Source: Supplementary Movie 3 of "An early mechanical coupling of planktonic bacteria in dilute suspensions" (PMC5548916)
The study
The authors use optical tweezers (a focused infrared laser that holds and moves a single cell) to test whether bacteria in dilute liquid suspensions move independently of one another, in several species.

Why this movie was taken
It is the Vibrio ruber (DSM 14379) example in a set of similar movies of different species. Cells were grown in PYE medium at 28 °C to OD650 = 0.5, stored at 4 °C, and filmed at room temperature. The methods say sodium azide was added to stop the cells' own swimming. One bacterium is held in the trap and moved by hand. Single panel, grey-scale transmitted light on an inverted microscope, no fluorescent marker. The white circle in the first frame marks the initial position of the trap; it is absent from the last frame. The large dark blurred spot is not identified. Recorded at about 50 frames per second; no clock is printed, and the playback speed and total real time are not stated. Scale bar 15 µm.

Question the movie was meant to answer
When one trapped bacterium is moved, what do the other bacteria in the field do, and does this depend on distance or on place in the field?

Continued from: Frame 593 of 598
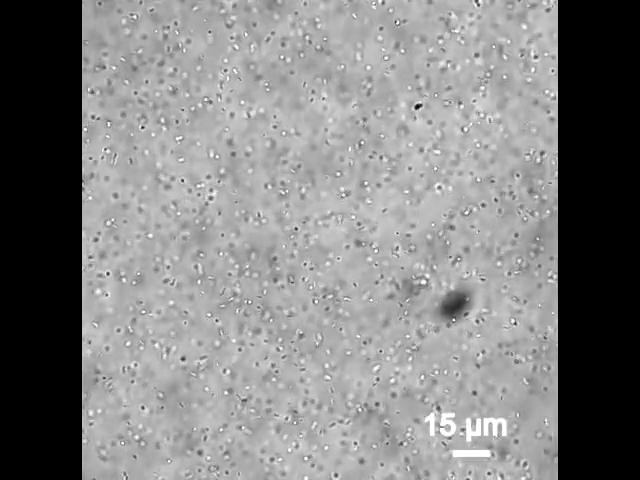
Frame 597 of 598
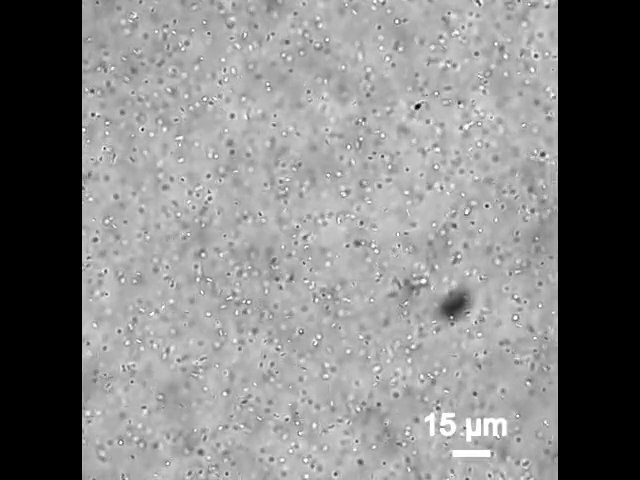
The trapped bacterium is parked beside the blurred spot, and the suspension is quiet: the bacteria only jitter, turn and change depth in place. Many can be followed from frame to frame, within about 1 µm, as thermal motion allows over these frames. Some rods swing between oblique and upright or leave focus without travelling, which Brownian rotation and small changes of depth would explain.

The quiet resembles what happens whenever the trap is held still, and it comes without a return of the displaced cells toward where they were before the last stroke. A stretched elastic network should pull them back, unless it relaxes within a few frames or yields; a viscous fluid would leave them where they stopped.

A short row beside the speck draws into a near-continuous line with no pull acting, so alignment alone is poor evidence of polymer links.

The contrast between this rest and the shared movement during a stroke a few frames earlier shows that the displacement of neighbours belongs to the trap's motion and not to flow through the chamber.

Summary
Azide-treated *Vibrio ruber* cells should move only by thermal jitter or when pushed or pulled, so the trap tests whether force passes between dispersed cells. Frames 1-56 are a held still. From frame 57 the trapped body is driven back and forth, usually over 30-60 µm, along several axes and through different parts of the field. It pauses near 121-133, 192-202, 280-293, 410-418 and from 587. It can be followed nearly throughout, except near 290-298 and 426-430.

Throughout, the other bacteria move with it: they share its heading, reverse when it reverses and stop when it stops. In the pauses they only jitter, by about 0.15 µm² in mean square per frame. That is what cells of this size would do in roughly 0.1 s, so playback is probably accelerated several-fold over the recording rate, and strokes then peak near 70-80 µm/s.

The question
Neighbours follow the trapped cell, and the response falls smoothly with distance. Along the trap's heading, cells at 10-20 µm move with about 10% of its speed, at 20-30 µm 7%, at 40-50 µm 4%, at 60-80 µm 2%, and near 115 µm about 1%. The decline is close to inverse distance, with no edge of a cluster within the field. Cells ahead of or behind the trapped cell move about twice as far as those beside it. Place matters little: averaged over parts of the field the values agree within about a quarter. A fixed speck and spot exclude stage movement, and the pauses and reversals exclude bulk flow.

What carries the force is not settled. Inverse distance, the difference between ahead and beside, no delay within one frame and no consistent recoil after stops are all expected from fluid drag by a body somewhat larger than one cell. A soft polymer mesh through the fluid could give a similar field, and could raise its strength. Beads dragged in cell-free medium, and enzyme treatment of the polymers, would separate them.

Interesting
The pull varies between strokes, from about 4% to 12% of the trap's speed at 10-30 µm, and is stronger when the trapped image is larger. It is weak at about 430-480, when a compact body, probably one cell, is held, and rises when the image becomes double. I am fairly confident of the association; drag on more cells or attached polymer could cause it, and depth could contribute. Trapping counted cells at a known depth would test this.

A curved body about 9 µm long sharpens by 497 and is lost by 512. It could be a filamentous cell or joined cells; I am confident of the shape but not its cause. Membrane and DNA stains would show septa and nucleoids.

A slender rod about 10-15 µm from the path at 142-165 is carried about 6 µm outward, rocks, and comes part of the way back. It may be turned by shear or by a tether. Tracking rotation and displacement of many rods against inert rods would reveal any elastic restraint.

